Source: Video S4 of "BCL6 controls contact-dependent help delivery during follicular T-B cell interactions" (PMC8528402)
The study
The authors use intravital imaging and other assays in mice to test what the transcription repressor BCL6 does in helper T cells when they interact with antigen-specific B cells.

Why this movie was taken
It compares T cells with two or one intact Bcl6 alleles in the same tissue. Bcl6+/+ OT-II T cells express CFP (shown cyan/blue), Bcl6+/- OT-II T cells express dsRed (red) and HEL-specific MD4 B cells express GFP (green). All were transferred into B6 mice, which were immunized with HEL-OVA. A follicle of the draining lymph node was imaged live by two-photon microscopy 96 h later. The colours mark cell identity only. Single panel; the sequence is played twice, with arrowheads on representative T-B contacts the second time. Printed clock 00:00 to 15:07, apparently min:s. Scale bar 20 µm.

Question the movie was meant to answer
How do T cells of each genotype contact the B cells, and do these contacts differ between genotypes?

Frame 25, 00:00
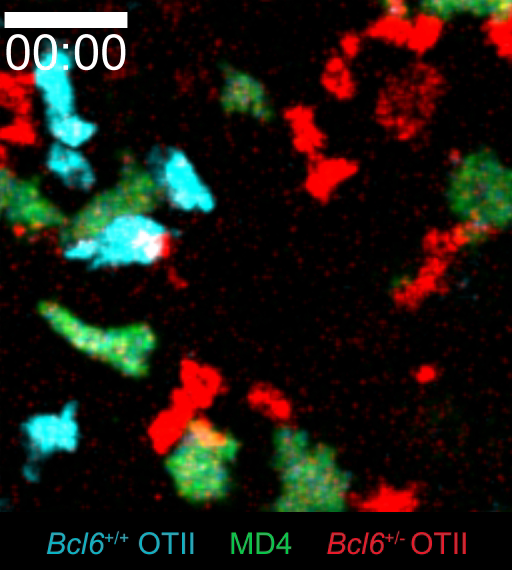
In this lymph node follicle, helper T cells are meeting the B cells that can show them their antigen. MD4 B cells capture HEL-OVA through their HEL-specific receptor, process it and present OVA peptide on MHC-II, which OT-II T cells recognise. In other studies, such contacts exchange T-cell help (CD40L, cytokines) for B-cell signals that sustain the follicular helper programme, with adhesion and SLAM-family molecules stabilising them. BCL6 drives that programme by repressing competing ones, and its dose may matter. Here T cells with two or one intact Bcl6 alleles share the same B cells and tissue, so a difference in contact would probably be T-cell intrinsic.

At 96 h, both genotypes are already among the B cells. Two Bcl6+/+ T cells flank one stretched MD4 cell, one lying broadly along it, while Bcl6+/- T cells abut other B cells, one with overlapping signal at the border. Such overlap could also come from cells stacked in depth. Elongated, lobed T cells and a tapered B cell suggest active crawling, and T cells of both genotypes also sit away from any labelled B cell. One frame cannot show how long contacts last, or whether Bcl6 dose changes them.

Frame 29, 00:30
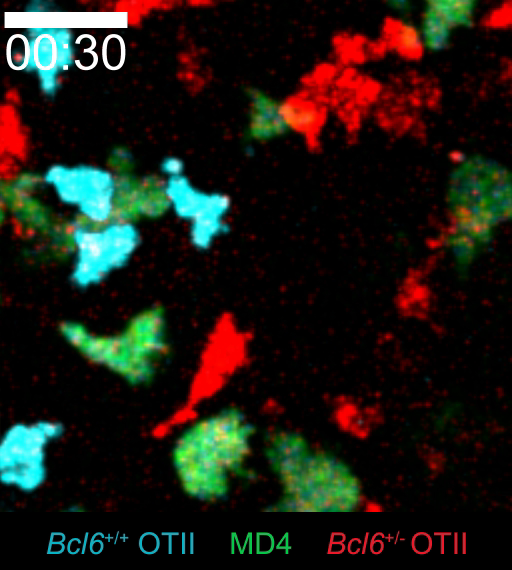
T cells of both genotypes are making and loosening B-cell contacts within half a minute, as expected of motile helper cells sampling antigen-presenting partners. A third Bcl6+/+ T cell crawls onto the stretched MD4 cell and presses broadly against it, so three now surround this B cell. The two earlier Bcl6+/+ partners stay but reshape: one shortens its broad interface, while the other spreads away yet keeps an end close to the B cell.

Bcl6+/- T cells are also engaging: one has advanced to touch a small MD4 cell, with overlapping signal where they meet. Another extends away from its B cell, its front advancing several micrometres while a thin tail stays beside the B cell. That tail is probably a uropod awaiting myosin-driven retraction, perhaps held by residual adhesion.

Actin remodelling probably lets T cells crawl without releasing a partner. These few encounters cannot yet separate a Bcl6-dose effect from local crowding.

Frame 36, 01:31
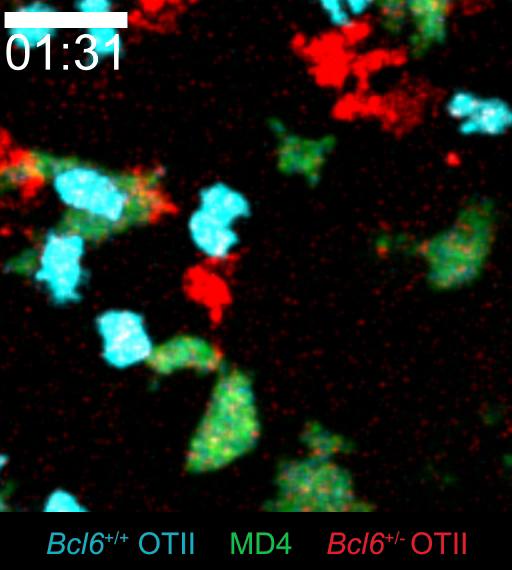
The T cells are splitting into those that hold a B cell and those that pass it by. Two Bcl6+/+ T cells stay on the stretched MD4 cell for the full minute, changing shape as they hold on. Their former third partner draws in its thin tether and leaves. Bcl6+/- signal then spreads over that end of the B cell, suggesting T cells of both genotypes share one antigen presenter.

Another Bcl6+/+ T cell, probably rising from another depth, joins the tapered MD4 cell by 01:11 and stays attached as this B cell narrows and moves, so the contact tolerates crawling.

Among Bcl6+/- T cells, one leaves the small MD4 cell by about 01:00. The tailed cell still has its thin rear against its B cell at 01:21, then retracts it by 01:31, supporting the uropod reading. That B cell tapers toward the departing tail, perhaps following or being pulled. The longest contacts seen so far are Bcl6+/+, but the sample is tiny.

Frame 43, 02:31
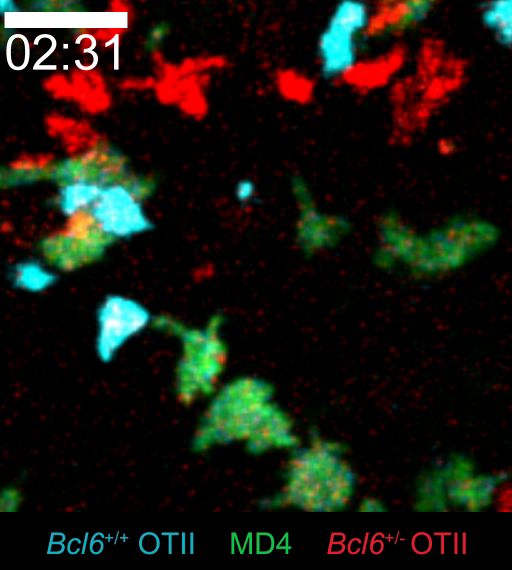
The most durable pairings are now being held under strain. The Bcl6+/+ T cell attached to the narrow MD4 cell keeps its hold while the B-cell body moves away. By about 02:11 only a thin B-cell process joins them, and it lengthens as the T cell becomes pointed toward it. A small adhesive patch, probably LFA-1 with ICAM-1 and perhaps SLAM-family pairs, could resist the pull.

On the stretched MD4 cell, one broad Bcl6+/+ contact persists, though its signal divides into two lobes that may be two T cells. The other long-term Bcl6+/+ partner shrinks to a small profile and has all but separated, so long contacts also end. Bcl6+/- signal shifts from this B cell's tip to its upper side, and a new overlapping patch appears lower down by 02:31, suggesting continued sharing, or stacking in depth.

Two unpaired T cells, one of each genotype, fade to remnants, probably crawling out of the imaged depth. More Bcl6+/- T cells gather nearby, several without a labelled B cell.

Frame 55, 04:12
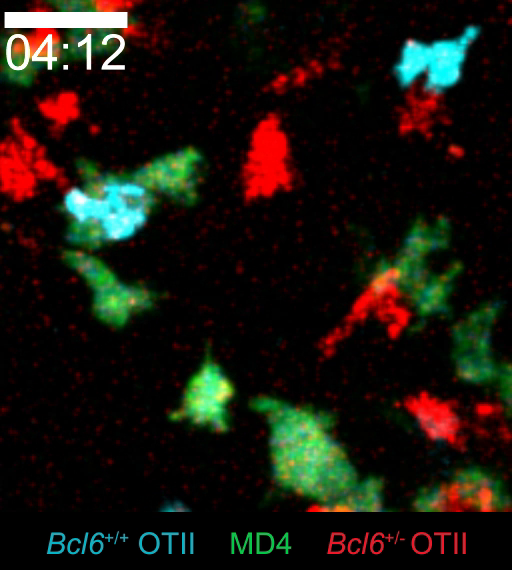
The system is now sorting durable contacts from ones that fail. The tethered Bcl6+/+ T cell parts from its MD4 partner by 02:41, about a minute and a half after docking, and then leaves the imaged depth, while the B cell retracts its process and becomes compact, as expected once tension is released.

The broad Bcl6+/+ contact, made by the T cell that arrived by 00:20, survives and keeps reshaping; about two-thirds of its outline faces B-cell signal at 04:12. The "stretched MD4 cell" now looks like at least two B cells bridged by T cells: the lower one separates by 04:12, its tapered end still pointing at the junction, while the Bcl6+/+ signal stays with the upper one.

A Bcl6+/- T cell in this cluster probably squeezes past the Bcl6+/+ cells, its signal shifting from below them to above by 03:22-03:32, then largely withdrawing to the side. Another Bcl6+/- T cell, visible from 03:22, crawls to a different MD4 cell and engages it by 03:52, trailing a thin rear, with about a quarter of its outline facing the B cell at 04:12. One Bcl6 allele therefore still permits B-cell engagement; whether this contact widens and lasts is the informative test.

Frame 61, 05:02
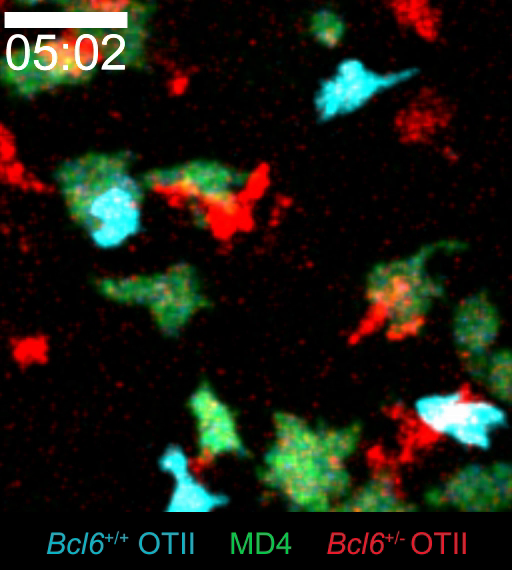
Both genotypes are still capturing and holding B cells, and the Bcl6+/- contact flagged earlier is passing its first test. That T cell stays on its MD4 partner for at least 70 s, its front spreading over or under the B cell while its thin rear shortens. The forked B cell draws into a rounder body with one long process on its far side, probably from its own actomyosin contraction.

A second, unpaired Bcl6+/- T cell crawls about 10 µm, touches an MD4 cell by 04:42 and spreads along its underside, its rear still projecting. By 05:02 this B cell is almost separate from the one held by the Bcl6+/+ T cell, so the "upper" B cell was probably two. The long-lasting Bcl6+/+ contact persists as its T cell compacts.

A free Bcl6+/+ T cell covers a similar distance, tail trailing. Other Bcl6+/+ cells enter the imaged depth or field; one overlaps a Bcl6+/- cell, by stacking or T-T contact. Motility and engagement look alike so far; duration remains the open question.

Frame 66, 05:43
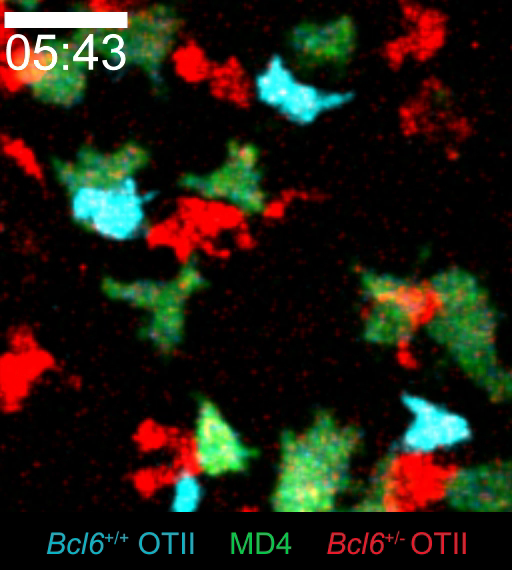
A Bcl6+/- T cell is giving up one B cell as it probes others, while another Bcl6+/- contact holds and widens. The T cell that had docked by 04:42 flattens along its MD4 partner and sends a front to the neighbouring pair held by the Bcl6+/+ cell by 05:22. It then pulls that front back and extends toward a third MD4 cell, whose process reaches up to meet it. By 05:43 a gap separates most of it from its first partner, so that broad contact lasted about a minute.

The 03:52 Bcl6+/- contact is now nearly two minutes old: this T cell's signal crosses its B cell, with about three-quarters of its outline against B-cell signal at 05:33, and lies where a second MD4 cell has moved alongside, perhaps touching both. The longest Bcl6+/+ contact persists.

The earlier mixed-genotype overlap clears by 05:12 after at least 40 s, so stacking, slow passing or T-T contact all remain possible. A Bcl6+/- T cell from that group then settles against an MD4 cell at the field's lower edge by 05:22. Partner switching could reflect weaker adhesion or normal sampling; one case cannot assign it to Bcl6 dose.

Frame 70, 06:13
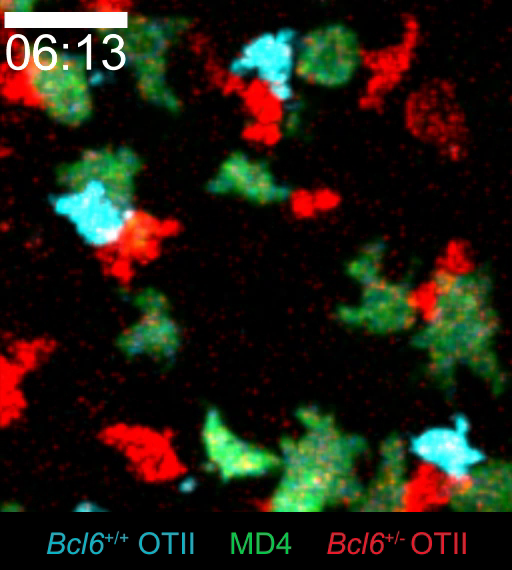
The Bcl6+/- T cells are trading partners while the longest Bcl6+/+ contact, now about six minutes old, holds. The T cell that was probing several B cells withdraws from its first partner and from the third MD4 cell, whose process shortens once the T cell's front has gone. It gathers against the held Bcl6+/+ pair, mostly overlapping the T cell, so stacking, T-T contact or renewed competition for that B cell are all possible.

The 03:52 Bcl6+/- contact is handed over rather than simply lost: that T cell draws in its tail and shifts onto the second MD4 cell, still touching the first at its edge after more than two minutes. Actin-driven protrusion on the new partner probably outpaces adhesion to the old one. At the lower edge, another Bcl6+/- T cell detaches within about 20 s.

A free Bcl6+/+ T cell turns and draws up beside a rounding MD4 cell, while a Bcl6+/- cell nears its other side. The pattern fits less stable Bcl6+/- contacts, but the sample is still small.

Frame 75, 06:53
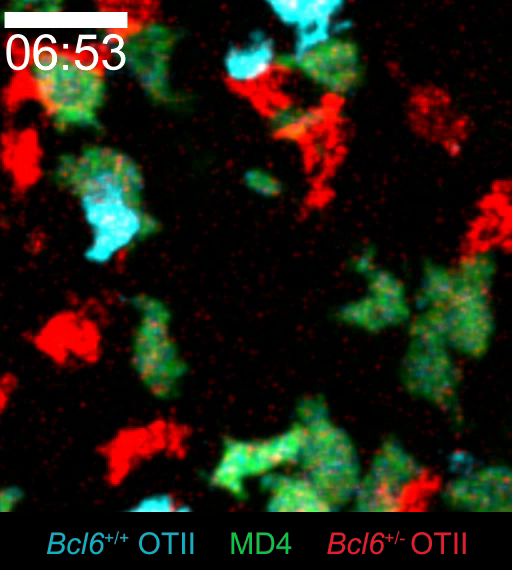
The longest Bcl6+/+ contact is outlasting its competitor. Between 06:13 and 06:53 the Bcl6+/- signal beside that pair thins to a trace, while the Bcl6+/+ T cell spreads back over its MD4 partner, now about six and a half minutes into the contact. The Bcl6+/- cell's rear briefly meets the MD4 cell below before fading, so it probably crawled out of the imaged depth.

The handed-over Bcl6+/- contact is also ending: that T cell leaves its first B cell by 06:23, after about two and a half minutes, crosses the second and pulls away, with only its rear near it by 06:53. The Bcl6+/- T cell at the field's lower edge, however, has stayed against its MD4 cell since 05:22.

Bcl6+/+ cells can let go quickly too. The one beside the rounded MD4 cell extends onto it by 06:23, then recoils by 06:43, and another Bcl6+/+ cell reaches the same B cell by 06:53. Nearby, two Bcl6+/- cells converge on an overlapping MD4 patch. Genotype may therefore shift the odds of a contact stabilising rather than dictate each outcome; one exceptional pair dominates this impression.

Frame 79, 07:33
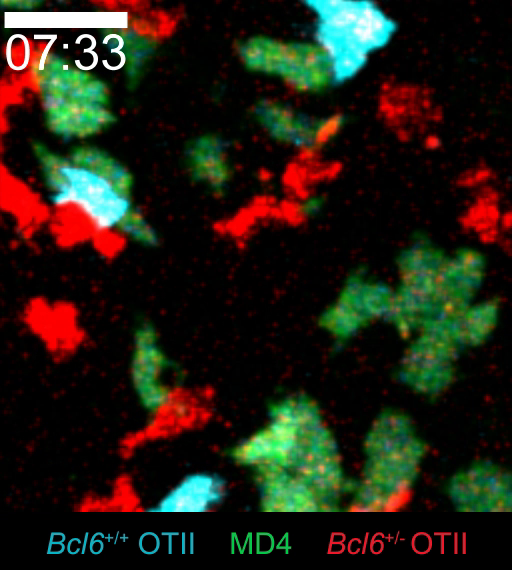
The longest Bcl6+/+ contact is now past seven minutes and still holding, but its competition has returned. A Bcl6+/- T cell appears faintly at the MD4 cell's edge at 07:13, probably rising from another depth, and brightens within 10 s. By 07:33 it lies mainly against the Bcl6+/+ T cell, which stays nested between two B-cell processes. The resident's broad interface may leave little membrane free, though stacking could also explain the overlap.

Bcl6+/- T cells still engage elsewhere: one crawls to the tapered MD4 cell below, touches it by 07:13 and stays about 20 s as its front spreads, and the one at the field's lower edge has kept its MD4 partner for over two minutes. Of the two converging Bcl6+/- cells, one fades while the other extends away, leaving a small overlapping tip on its B cell.

Bcl6+/+ contacts diverge too. On the upper MD4 cell, the T cell that had recoiled shrinks to a spot and disappears, whereas the Bcl6+/+ newcomer converts a thin process into a broad contact as this B cell elongates. One T cell's loss is quickly followed by another's engagement of the same B cell.

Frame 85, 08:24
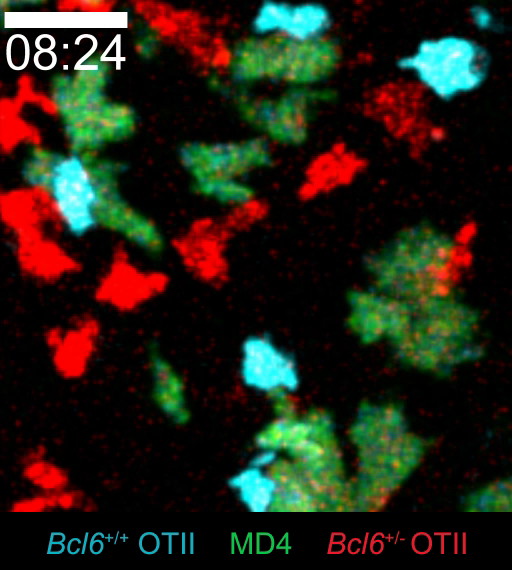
The resident Bcl6+/+ T cell outlasts another Bcl6+/- visitor, keeping its MD4 partner for about eight minutes even as it narrows and the B cell lengthens. It also reaches a neighbour: the upper MD4 cell sends a process down by 07:44-07:54, and at 08:04 a T-cell process meets it. The Bcl6+/- visitor spreads along the resident's B-cell process by 07:44, then turns and detaches by about 08:14. It did reach B-cell membrane, so lack of free surface alone does not explain its departure; weaker adhesion or normal scanning could.

The main body of one Bcl6+/- T cell leaves the tapered MD4 cell by 07:54, about 40 s after touching it, and fades; another pulls free of its B cell by about 08:24. The one at the field's lower edge keeps contact for nearly three minutes, until it passes out of view around 08:14-08:24. A further Bcl6+/- cell docks on the MD4 cluster at 07:54 and remains, its rear trailing.

Two Bcl6+/+ cells newly engage the lower MD4 cells, one apparently joined by a slender B-cell process. The upper Bcl6+/+ signal separates, so it was probably two T cells: one stays along the MD4 cell while the other leaves. Both genotypes still initiate contacts, and retention varies within both.

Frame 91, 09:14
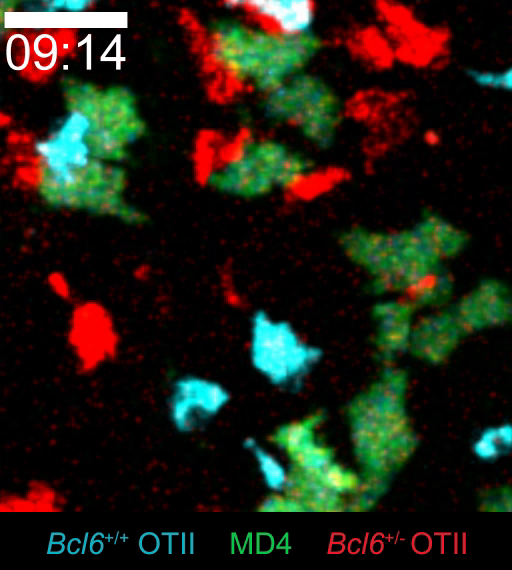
The resident Bcl6+/+ T cell, now about nine minutes with its MD4 partner, is widening its hold on a second B cell. The upper MD4 cell, already touched by a process at 08:04, is met more firmly from 08:44; the T-cell signal becomes two-lobed by 09:04 and then gathers at the B-cell junction, touching both. Actin-driven spreading probably gains the new interface before the old one is released, although two lobes could also be two T cells. A neighbouring Bcl6+/- T cell instead crawls off, dragging a thin uropod; other Bcl6+/- signal stays along the resident's outer edge.

Bcl6+/- contacts are not all brief. The cell docked on the MD4 cluster since 07:54 wedges between B cells and is still there after 80 s, though its signal shrinks. Two more meet opposite ends of one MD4 cell by 09:04, and another lines the upper MD4 cell for at least 40 s.

The Bcl6+/+ cell joined by a slender B-cell process separates by 08:44, and that process shortens. Retention thus varies within both genotypes, and the resident remains the outlier.

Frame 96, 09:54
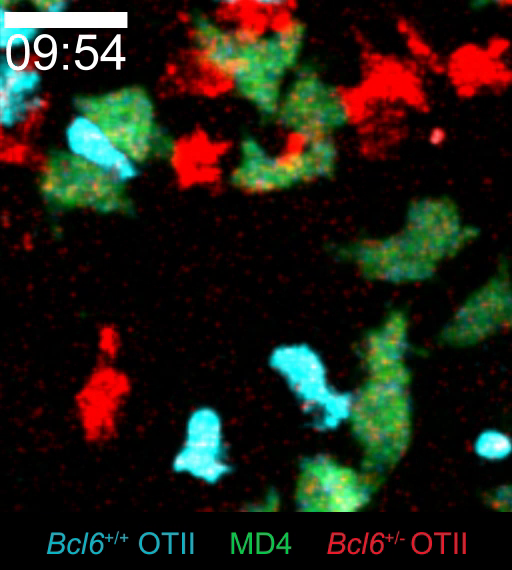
The resident Bcl6+/+ T cell turns its two-partner contact into a sandwich. About nine and a half minutes into its first contact, it pushes a foot between the two B cells by 09:34 and by 09:54 lies as a narrow wedge with a flank against each, so it could be engaging both at once. Bcl6+/- signal at its outer edge withdraws meanwhile.

Several Bcl6+/- contacts end. Of the pair at opposite ends of one MD4 cell, one is gone by 09:24; the other rounds up and a gap opens by 09:54. The cell docked since 07:54 dwindles and vanishes by 09:44, possibly by leaving the imaged depth. Yet the one lining the upper MD4 cell persists to about 80 s, and others newly reach neighbouring B cells.

A free Bcl6+/+ cell narrows its front and touches an elongated MD4 cell by 09:54, while another Bcl6+/+ sliver loses its partner within 10 s. An unpaired Bcl6+/- cell crawls about 10 µm in 40 s, uropod trailing, so reduced Bcl6 dose does not visibly cripple motility; any deficit more likely concerns how T cells engage or keep B cells.

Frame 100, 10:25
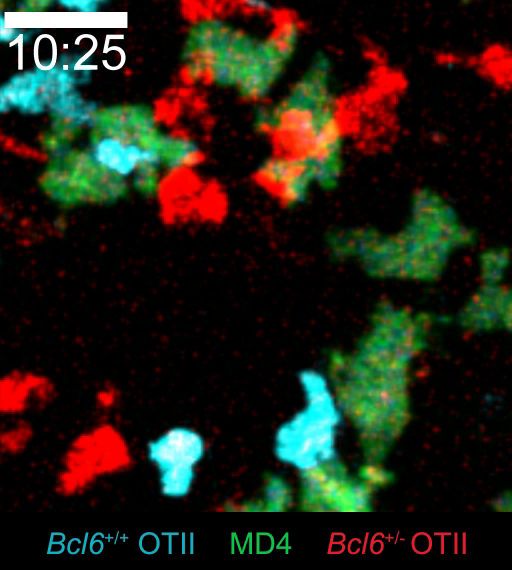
The resident Bcl6+/+ T cell is contracting without releasing its partners. Now about ten minutes into the contact, it shortens from a wedge to a compact body while the two MD4 cells close around it; it may be sinking between them, so its true interface is hard to judge. A second Bcl6+/+ cell reaches the upper MD4 cell by about 10:15.

The Bcl6+/+ T cell that touched the elongated MD4 cell at 09:54 flattens along it, then pushes its front onto the lower MD4 cell by 10:25. Its rear still lies beside the first, so it probably bridges both, as the resident did.

Bcl6+/- cells engage just as readily. One spreads from a small patch to broad overlap with the curved MD4 cell, or rises over it, while another meets a process extended by the upper MD4 cell. An unpaired one crawls about 9 µm, drawing its uropod thin, whereas an unpaired Bcl6+/+ cell mostly reshapes. Initiation again looks similar; these new contacts must now prove durable.

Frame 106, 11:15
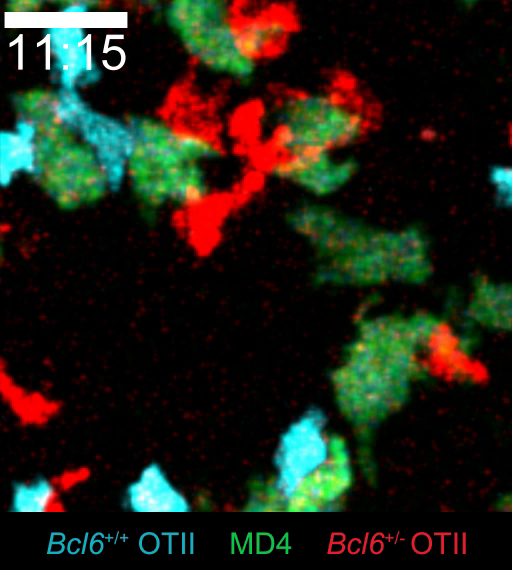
The long-lived Bcl6+/+ contact ends as a visible pairing, but another Bcl6+/+ cell takes over the site. The resident shrinks to a spot by 10:45 and is no longer distinct by 10:55, about ten and a half minutes in. It probably sank out of depth, as suspected, so true release is unproven. Meanwhile a dimmer Bcl6+/+ T cell pushes a process to the same cleft and widens into a wedge against both MD4 cells as they part. A third Bcl6+/+ cell flattens on the left-hand B cell by 11:15.

The Bcl6+/+ cell that bridged two MD4 cells lets go of the elongated one by about 10:45 but keeps the lower. A Bcl6+/- cell appears on the elongated cell's far side and stays at least 30 s.

On the curved MD4 cell, broad Bcl6+/- overlap retreats to an edge while a thin process stretches to another Bcl6+/- cell, possibly T-T contact. That cell keeps a tip on its own B cell. These Bcl6+/- contacts have narrowed yet not failed, weakening a simple retention split.

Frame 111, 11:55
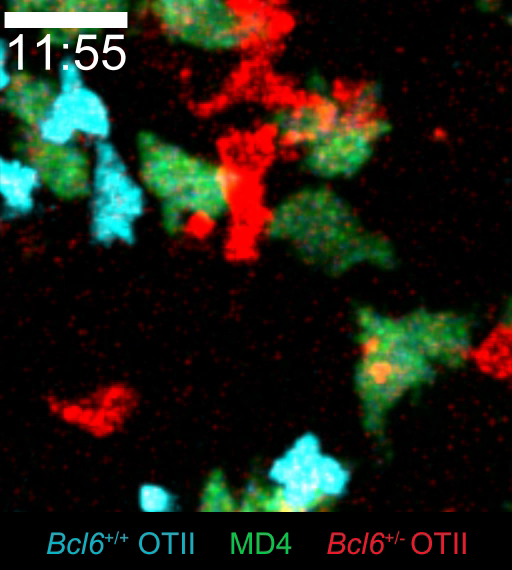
The B cell freed by the resident is changing hands, from Bcl6+/+ to Bcl6+/- T cells. The replacement Bcl6+/+ T cell broadens across the cleft and spans both MD4 cells until 11:35, then slides downward. By 11:55 gaps separate it from both, so the takeover lasted only about a minute. A second Bcl6+/+ cell spreads onto the left-hand B cell.

On the right-hand B cell, one Bcl6+/- T cell draws away by 11:45 and another shrinks to a spot beside it. A third, crawling down from the curved MD4 cell, docks by 11:45 and widens its interface by 11:55. Its thin process separated from its Bcl6+/- neighbour by 11:25, so it was probably a searching front rather than stable T-T contact.

Lower down, a Bcl6+/+ cell has kept its MD4 partner about 90 s, while the Bcl6+/- cell on the elongated MD4 cell has nearly left after about 70 s. Turnover now looks similar in both genotypes.

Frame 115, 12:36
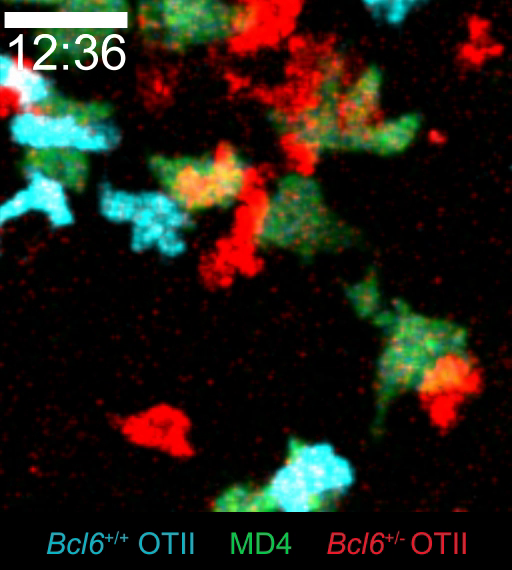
The B cell that lost its long-term Bcl6+/+ partner is now firmly engaged by a Bcl6+/- T cell. That cell's overlap grows from an edge at 11:55 to much of the B cell by 12:36, suggesting an actin-driven front spreading over or under it. Its elongated body also lies against a dimmer MD4 cell from about 12:16, so one T cell probably bridges two partners, as Bcl6+/+ cells did.

The displaced Bcl6+/+ cell had not given up: it extends a process to the same B cell by 12:16 and then draws its body alongside, so the separation at 11:55 was a pause.

On the forked lower MD4 cell, Bcl6+/- signal shifts across to the opposite edge by 12:16 and broadens, probably one T cell crawling across; another at the field edge separates. The lower Bcl6+/+ pair passes two minutes, and another Bcl6+/+ cell flattens between two MD4 cells. Bcl6+/- cells can clearly build broad contacts; their durability remains the test.

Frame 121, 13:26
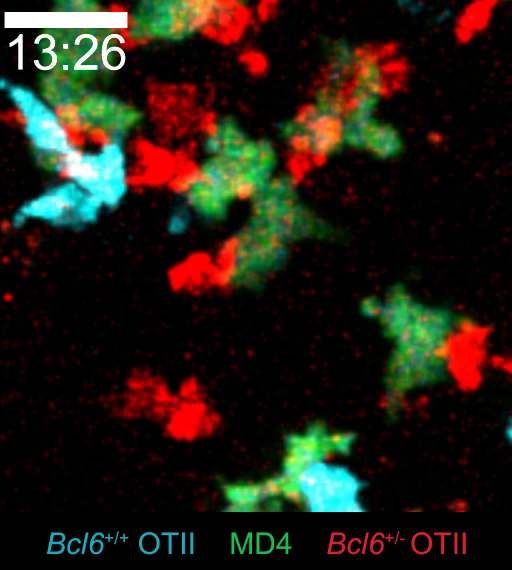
The Bcl6+/- T cell that had spread over the freed B cell is passing across it rather than settling. Its overlap stays broad until about 12:56, then shifts to the far edge, and by 13:26 only a narrow end still touches, about 100 s after docking. The elongated Bcl6+/- body separates from this overlap by 12:46, so the supposed bridge was probably two T cells. That second cell keeps a narrow hold on the dimmer MD4 cell for over a minute.

The returning Bcl6+/+ cell fades to a remnant, probably leaving the imaged depth. Nearby, another Bcl6+/+ cell slides out from between two MD4 cells, and Bcl6+/- signal appears in the vacated cleft from about 13:06.

On the forked B cell, the Bcl6+/- contact narrows to an edge but survives about 70 s. The lower Bcl6+/+ pair reaches three minutes, its T cell compacting as the B cell extends processes. Broad overlap therefore does not predict durability; crawling can produce it too.

